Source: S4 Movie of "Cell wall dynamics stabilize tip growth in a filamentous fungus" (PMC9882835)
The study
The authors map cell wall thickness around live, growing hyphae of Aspergillus nidulans, together with secretory vesicles, and study how wall secretion, wall expansion and growth relate, with a mathematical model.

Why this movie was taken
It is one of several cases in which growth or secretion may change quickly, here the formation of a lateral branch on a hyphal compartment; no drug or shock is mentioned. The coloured line is a computed map of local wall thickness along the cell contour, from the distance between a plasma membrane marker and a fluorescent lectin on the outer wall surface. No colour bar is shown, so which colours mean thicker is not given. The grey image is presumably mCherry-RAB11, which labels post-Golgi exocytic vesicles; it appears inverted (signal dark). Single panel; the two coloured lines are presumably the two sides of one hypha. Spinning disk confocal, mid-plane. Printed clock 0 to 40 min, apparently about 1 min per frame. Scale bar 2 µm.

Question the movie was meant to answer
How do vesicle signal, cell shape and wall thickness behave over time along the hypha during branching?

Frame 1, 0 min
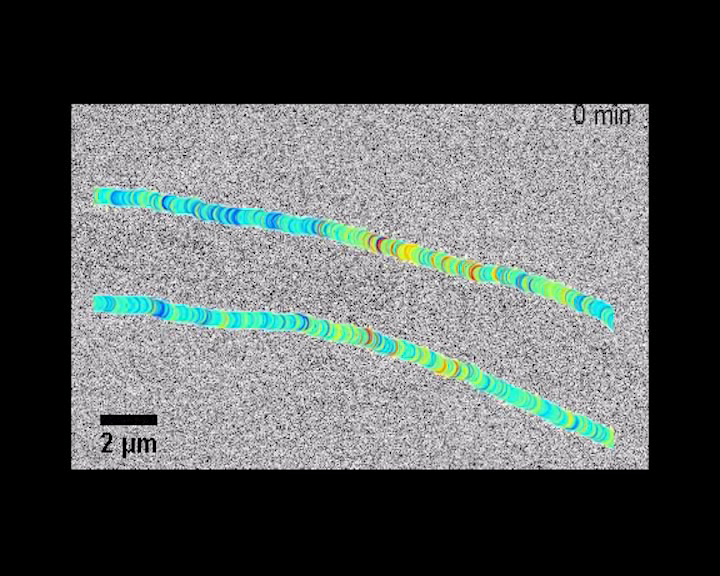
The hypha is a walled tube under turgor, and this stretch of its flank is still an unbranched side wall. Its two sides run smoothly and nearly parallel, about 4 µm apart, with no bulge on either.

In filamentous fungi, growth is normally confined to the tip. Post-Golgi vesicles carrying RAB11 travel along the cytoskeleton and fuse there, delivering membrane, wall-building enzymes and some wall material, while turgor stretches the new, yielding wall. Flank wall is normally cross-linked and stiff. To branch, the hypha must set up a new polarity site, send vesicles to it and make the old wall yield. If expansion outpaces delivery the wall should thin, and if delivery leads it should thicken, so the movie probes how closely the two are matched.

For now, the presumed mCherry-RAB11 signal shows no focus at either side, only grain, so no exocytic site is detectable; sparse vesicles could be lost in that noise. The wall map is patchy, and the stretch from mid-length onward reads thicker than the other half, more clearly on one side. On the 0–200 nm scale that the same paper's companion movies print, and which this map probably shares, that is roughly 100–110 nm against 75–80 nm. The sharpest spots are probably measurement noise. Whether this stretch foreshadows the branch site is open.

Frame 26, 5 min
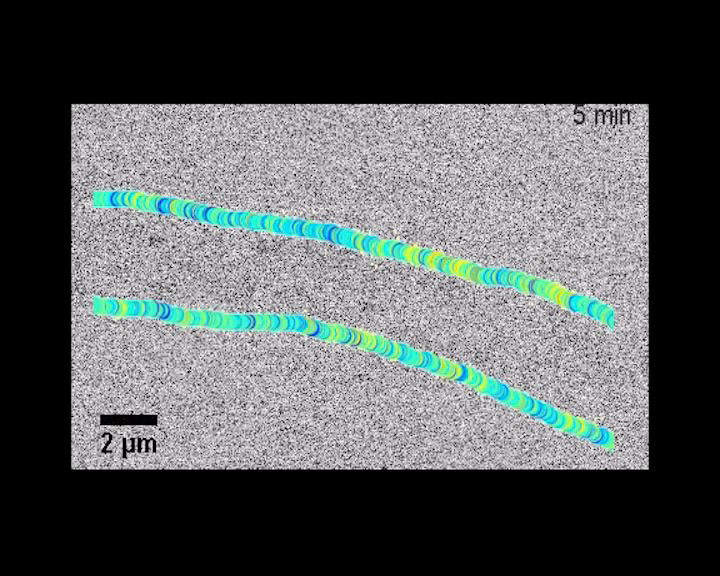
The hypha keeps its flank mechanically quiet: neither side wall bulges or moves apart over these five minutes, so turgor is not yet deforming it detectably. Any polarity machinery assembling at a future branch site is still below what this movie can show.

Presumed mCherry-RAB11 signal does not build up against either wall. A faint cluster inside the hypha at 3 min is gone a minute later, and another weak patch lies in the cytoplasm now. These could be vesicles or late Golgi membranes passing through, but they barely rise above the grain.

The sharpest spots on the wall map change from minute to minute, which supports reading them as measurement noise, since a cross-linked wall is unlikely to be remodelled and restored that fast. The broader, thicker-reading stretch stays every minute on one flank, near 90–120 nm against 75–80 nm in the other half, and appears more weakly opposite it. A difference shared by both flanks could be a real gradient along the hypha or a bias of the measurement there; it also argues against it marking a one-sided branch site.

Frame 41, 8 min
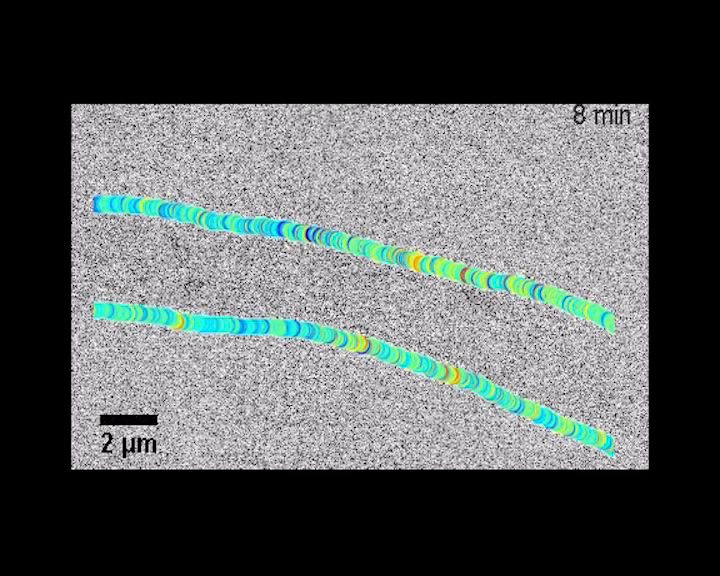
The hypha is still holding its flanks as non-growing side wall, with no sign that a branch has begun to push out. Both walls shift together by roughly 0.2 µm and keep their spacing, so the cell, or the stage, has moved slightly; turgor stretching one yielding patch would instead displace that flank alone.

Presumed mCherry-RAB11 is slightly stronger in the cytoplasm than outside, but no cluster persists at either wall. Local exocytosis therefore remains undetectable, though polarity proteins, unlabelled here, could already be assembling.

The sharpest wall readings keep relocating within a minute, consistent with measurement noise. The broader, thicker-reading stretch recurs in all four minutes along one flank, just beyond mid-length. The opposite flank is patchier from minute to minute but still reads high at about the same position, by a smaller amount. A shared pattern fits a lasting gradient along the hypha or a bias in the measurement, and it does not identify a branch site on either side.

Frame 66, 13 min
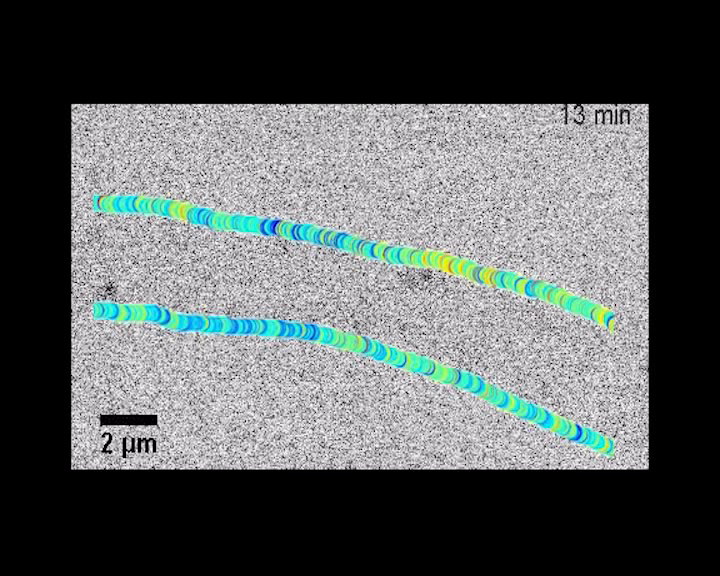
The hypha gathers a strong, brief cluster of presumed mCherry-RAB11 under one flank, and that flank then begins to lift. At 10 min the cluster covers about half a square micrometre, roughly 0.7 µm inside the wall, just beyond mid-length, and is by far the strongest gathering so far. It is nearly gone a minute later, then weaker signal returns nearby at 12 and 13 min. At one frame per minute I cannot tell returning vesicles from new ones, or see fusion. Another cluster lies near the opposite wall toward one end at 13 min, so membrane traffic is not confined to this flank.

Over the place where the cluster sat, the wall stands about 0.15–0.2 µm outside its earlier line at 12 and 13 min. That is small but above the roughly 0.1 µm jitter of earlier minutes, and the opposite flank keeps its shape. Turgor may therefore be starting to push out locally softened wall. Vesicles arriving two or three minutes before this would fit delivery of wall-loosening enzymes, but one coincidence does not show cause.

The thicker-reading stretch persists through every minute here. Because it preceded the cluster, the cluster cannot have caused it from the start.

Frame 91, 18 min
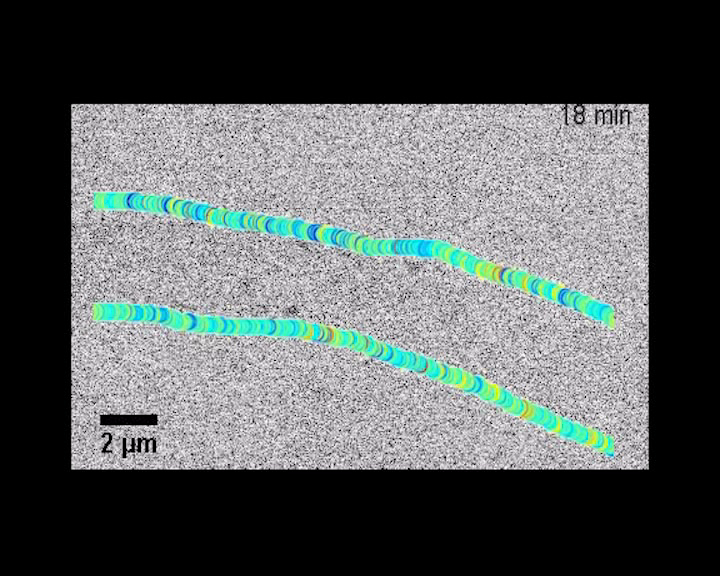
The hypha has begun to branch: one flank yields just beyond mid-length, over the place where vesicles gathered at 10 min. The outward shoulder that was just emerging at 13 min is clear at 14 min, at about 0.25 µm, and reaches about 0.45 µm by 18 min, while the opposite flank keeps its shape. Because this patch alone bulges, turgor is probably pushing out locally loosened wall. The two flanks also separate by about 0.1 µm along the whole stretch; the parent hypha may be swelling slightly, or the focal plane may be moving toward its widest section.

Presumed mCherry-RAB11 gathers under this flank again at 16 min, more weakly than at 10 min, and is faint or absent there in the other minutes; by 18 min a cluster lies near the opposite wall. Delivery may therefore come in bursts, or a sparse steady supply may be hidden in the grain. Expansion can evidently begin without a vesicle focus that persists, though not necessarily without an earlier burst.

The wall over the shoulder now reads thinner, about 75–90 nm against 85–108 nm before, while the slope just beyond it and the opposite flank change little. This suggests that expansion is running slightly ahead of delivery, although new curvature could bias the measurement.

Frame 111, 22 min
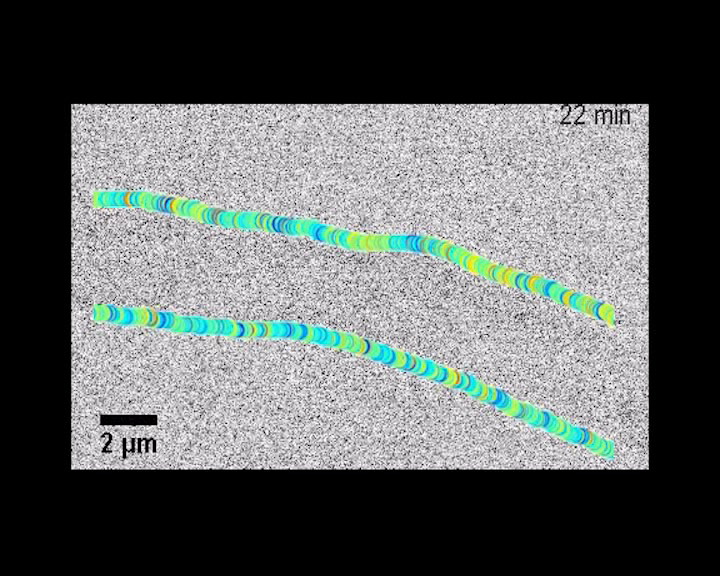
The young branch has almost stalled. Over four minutes the crest of the shoulder rises only about 0.05 µm, within the measurement jitter. The crest also broadens and shifts roughly half a micrometre along the hypha, because the wall before it moves out by up to 0.2 µm, so turgor is probably still stretching a patch of soft wall whose limits are not fixed, rather than a focused tip. The flanks keep separating slowly along the whole stretch, by about 0.1 µm more, so the swelling or focal drift continues independently of the shoulder.

Presumed mCherry-RAB11 stays scattered: transient clusters appear deeper in the cytoplasm or toward the opposite wall, and none persists beneath the shoulder. A stable vesicle supply therefore still cannot be detected, though sparse fusion could escape notice.

The wall map is becoming more informative. The crest keeps reading thinner, about 80–85 nm, than the slope just beyond it, where the older, thicker reading near 100 nm persists. This suggests the expanding patch is separating from older wall. Thinning fits expansion a little ahead of delivery, though curvature bias remains possible.

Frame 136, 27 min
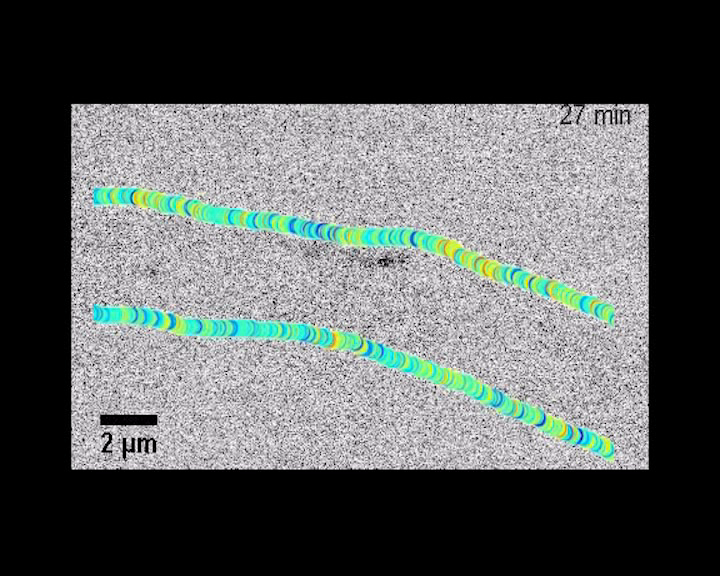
The hypha now appears to be directing exocytic traffic to the young branch. Presumed mCherry-RAB11 gathers faintly beneath the shoulder from 23 to 25 min, then much more strongly at 26 and 27 min, becoming compact and moving slightly toward the crest. Unlike the earlier scattered clusters, this one recurs every minute, so polarity cues and the cytoskeleton are probably capturing vesicles there. It still lies about 0.9 µm inside the wall: this could be a forming vesicle supply centre, or late Golgi membrane acquiring RAB11, and fusion itself is not visible.

The wall before the crest, over this cluster, moves out by roughly 0.2 µm, filling part of the dip. The gathering is no stronger than the single burst seen at 10 min, before the wall yielded; what is new is that it repeats. Vesicle bursts may thus help start the yielding, and the yielding patch may then help hold vesicles nearby; the movie cannot separate these. Both flanks meanwhile move apart by another 0.1 µm along the whole stretch.

The crest still reads thinner, about 80–90 nm, than the slope beyond it, near 100–108 nm, and no abrupt thickness change accompanies the vesicle rise.

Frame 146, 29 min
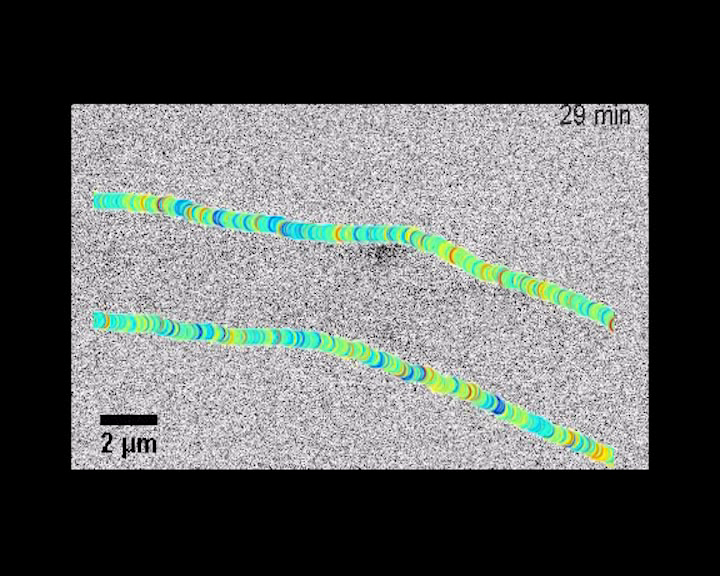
The young branch is bulging more clearly, and exocytic traffic is returning to it from closer range. Both ends of the hypha and the opposite flank drift about 0.1–0.25 µm away from the branch side, yet the shoulder moves slightly outward. Hyphal width at the shoulder grows by roughly 0.3–0.4 µm, of which about 0.1 µm is shared along the whole stretch, and the slope beyond becomes more distinct. Turgor is probably still stretching local soft wall, perhaps faster than before, although two minutes is too short to establish a rate.

Presumed mCherry-RAB11 fades beneath the shoulder at 28 min, while a small cluster appears near the opposite wall, then gathers broadly just under the shoulder at 29 min, now about 0.6 µm inside the wall. The supply is thus less steady than I inferred at 27 min; vesicles may arrive in pulses, or leave the focal plane. Recurrence beside the expanding wall supports directed delivery, but fusion remains unseen.

The slope still reads thicker than the crest, though less so: the crest rises to about 90–100 nm, near its value before branching. Delivery may be starting to catch up with expansion, but two minutes of noisy readings cannot settle this.

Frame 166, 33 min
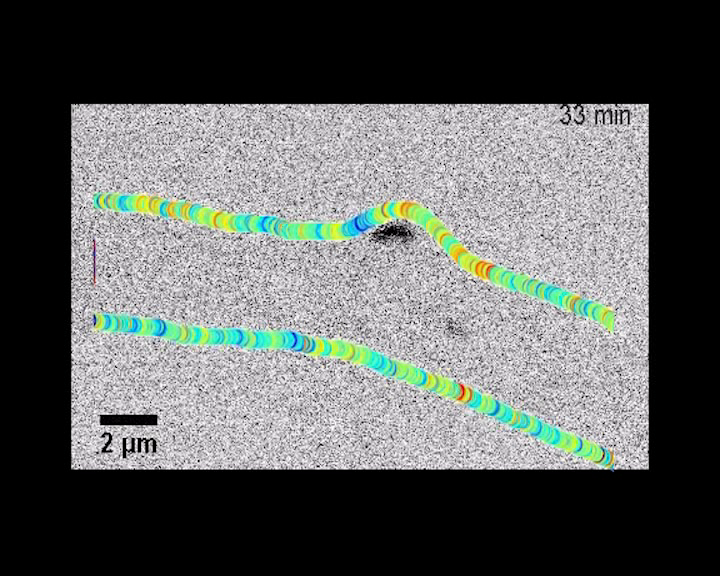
The hypha has shifted from slow bulging to polarised branch outgrowth. The young branch's crest advances about 0.2 µm each minute, gaining almost 0.9 µm while the wall before it and the opposite flank barely move, so turgor is expanding a local dome several times faster than before.

Presumed mCherry-RAB11 is now present beneath the crest every minute. It strengthens into a compact cluster by 31 min, spreads under the dome at 32 min, and is dense again at 33 min, covering about twice the area it did at 29 min. Because this pool follows the advancing crest, it probably represents sustained vesicle delivery, consistent with a developing supply centre. The pool was already gathering at 29 min, and its strengthening and the faster expansion then rise almost together, suggesting mutual reinforcement, though the order is unresolved and fusion is unseen. Small clusters deeper inside show that membrane traffic continues elsewhere.

The crest's wall now reads about 100–110 nm, close to the far slope and at least as thick as before branching, so the thin crest of the slow phase is gone. The near slope reads lowest. The wall is not thinning as growth accelerates, so secretion has probably caught up with expansion. Readings also creep up along the rest of this flank, however, so part of the rise may be measurement drift.

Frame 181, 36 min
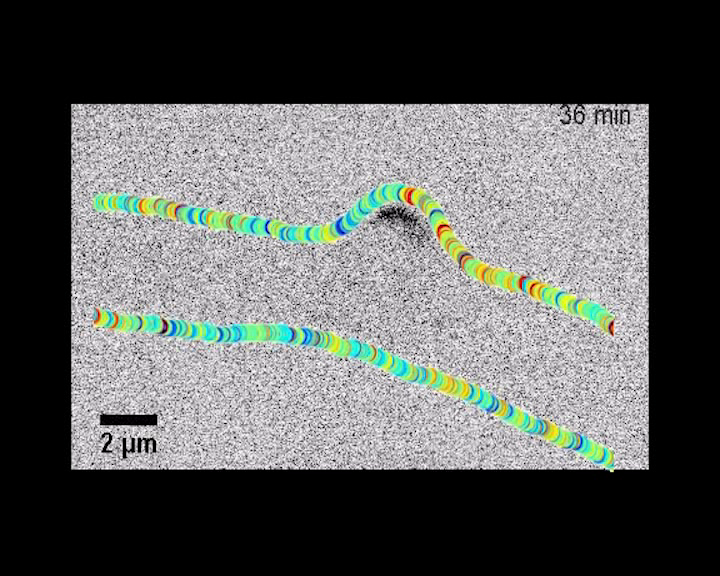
The hypha is sustaining polarised outgrowth: the crest advances about 0.2 µm per minute on average, 0.6 µm in all, while the wall on both sides of the base and the opposite flank shift much less. Yielding is thus confined to the dome, and its junctions with old, stiff wall are sharper. The crest and the flank before it move out most; the far slope mainly steepens. The parent hypha, which had widened slowly since about 14 min, narrows by 0.2–0.3 µm between 34 and 36 min; so quick a change along the whole stretch suggests a refocus, or a drop in turgor, and growth does not stop with it.

Presumed mCherry-RAB11 stays dense beneath the crest every minute, changing from a compact cluster to a crescent that spreads down the far side by 35 min and lines the dome at 36 min. Vesicles are probably accumulating close to the expanding membrane, although the pool does not mirror the uneven expansion. No comparable cluster persists deeper in the cell.

The crest reads thinner than the far slope at 34 min, but by 36 min both read near 115–120 nm, while the near slope reads about 90 nm, like the non-growing opposite flank. The crest is therefore not thinning as it expands. Secretion is probably at least matching expansion.

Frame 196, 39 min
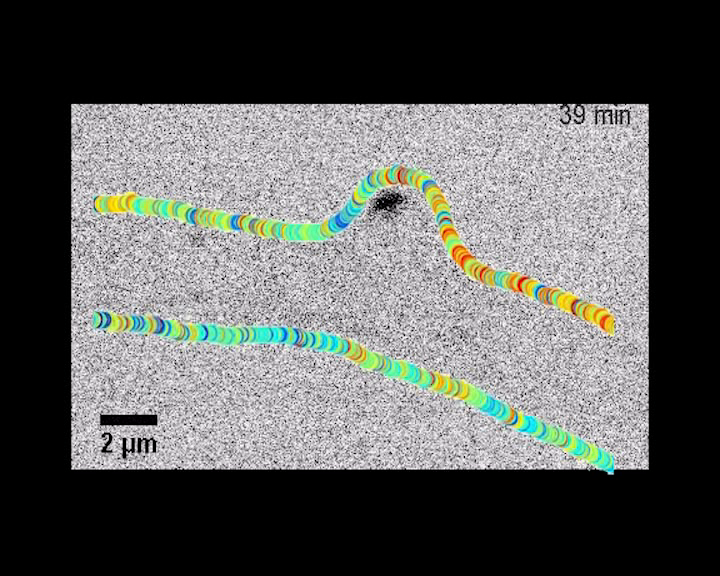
The hypha keeps extending its young branch at the same average rate: the crest gains another 0.6 µm or so in three minutes, unevenly from minute to minute, while the opposite flank and both base junctions stay almost still. Both sides of the dome steepen, so new surface is being added by the dome rather than by recruiting more old side wall.

The presumed mCherry-RAB11 pool advances with the crest but keeps changing form: compact at 37 min, spread down the far side at 38, compact again at 39 and slightly toward the near side. The crescent I described lining the dome was therefore transient. The pool's centre stays about 0.9 µm inside the wall, consistent with a vesicle supply centre whose contents are continually replaced, though turnover and fusion are unseen. Small clusters deeper inside do not persist.

The crest reads about 110–135 nm and the far slope about 105–125 nm, both thicker than the opposite flank, while the near slope is lower and closer to it. The crest may thus be thickening a little even as it grows, which would fit delivery running slightly ahead. Readings rise along much of this flank, though, and the sides of the dome are steep, so measurement drift or tilt could account for part of it.

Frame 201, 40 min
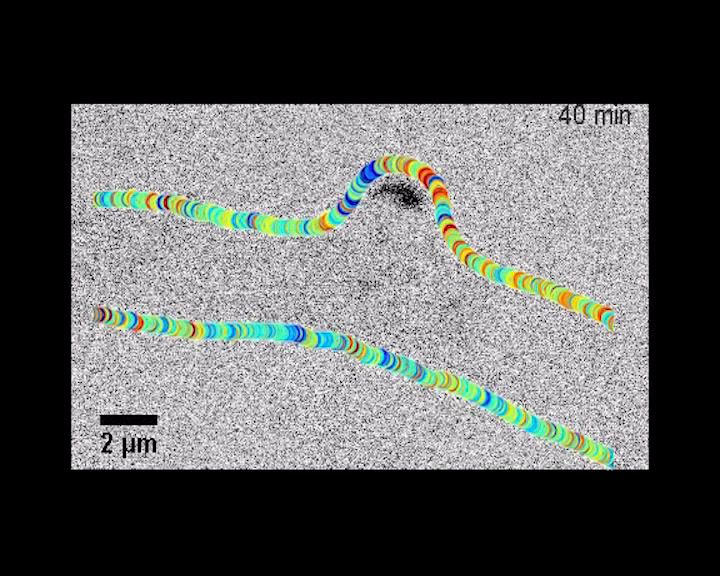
The hypha ends the movie with its branch still growing at about the rate held since 30 min. The crest moves out by roughly 0.4 µm, but the side walls and opposite flank drift the same way by nearly 0.2 µm, leaving a real advance of about 0.2–0.25 µm. Yielding therefore remains confined to the dome.

The presumed mCherry-RAB11 pool opens from a compact cluster into a crescent following the dome's curve, densest toward the far side. I called the earlier crescent transient, but its return suggests the pool alternates between forms, probably as vesicles are redistributed and replaced beneath the membrane. Both a compact body and a crescent have been reported in A. nidulans (PMC12704382). Fusion remains unseen.

The near slope reads thin, about 65 nm, against about 120–130 nm at the crest and far shoulder, although the pool has switched sides. Wall thickness therefore does not visibly track vesicle position minute by minute. Overall, a brief vesicle burst came first, then slow yielding with a thinner-reading crest, then renewed gathering, and finally fast growth with a sustained pool while the crest reading recovered. This fits secretion lagging expansion slightly at first and then at least matching it, though noise, curvature and drift limit how firmly the map can say so.

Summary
A hypha is a turgid tube with a stiff side wall. To branch, it must make a patch of that wall yield and redirect secretory vesicles to it. From 0 to 11 min both flanks held their shape. At 10 min presumed mCherry-RAB11 gathered strongly but briefly under one flank, and from 12–13 min that flank yielded there into a low shoulder. It grew to about 0.45 µm by 18 min and then almost stalled, probably because turgor stretched locally loosened wall. RAB11 signal gathered beneath it again at 26–27 min, weakened at 28, returned at 29 and was present every minute from 30 min. Outgrowth then accelerated to about 0.2 µm per minute, reaching a dome about 3 µm high by 40 min, while the opposite flank kept its shape. The vesicle pool advanced with the dome, switching between compact cluster and crescent. This fits a loop in which growth and delivery sustain each other, but fusion and turgor were not measured.

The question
Largely answered for vesicles and shape: a brief cluster under a still-unbulged flank (10 min), a shoulder without a lasting focus (14–22 min), renewed gathering (26–29 min), then a dome with a sustained pool (30–40 min). A strong burst preceded visible yielding; fast growth and the sustained pool began nearly together. Wall thickness is less certain, because this map has no scale; companion movies of the same paper print one, 0–200 nm. Read on it, the shoulder's wall thinned from about 98 to 84 nm during slow yielding, while the opposite flank at that position did not change. The crest then returned to about 100 nm as the pool became lasting, and read about 120 nm or more by 36–40 min. This fits secretion lagging slightly, then matching or exceeding expansion. Readings also rose along the rest of the branch-side flank, so part of the late rise may be measurement drift, and curvature could bias both changes.

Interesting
First, vesicle clusters seem to lead the bulge. The 10 min cluster lay under the place that lifted first. Later clusters (13, 16, 26–27 min) formed progressively farther to one side, and the crest moved about 1 µm that way before settling over the pool. Vesicles may set the growth axis. Moderately sure, from one branch; test with faster imaging of RAB11 and polarity proteins across many branches, or by displacing the cluster.

Second, the two flanks of the parent hypha moved apart by about 0.5 µm, some 13%, along the whole stretch between about 14 and 34 min, then came partly back by 36 min. The hypha may swell as it branches, or the focal plane may have drifted. The separation is clear, its cause uncertain; test with three-dimensional imaging of hyphal diameter.

Third, the wall just beyond mid-length read thicker from the first minutes, near the later branch site, but the opposite flank shared the pattern more weakly. It is therefore a poor predictor of which side branches and may be a gradient along the hypha or a bias. Low confidence that it matters; test whether early thickness predicts branch sites, with electron microscopy or stiffness mapping.

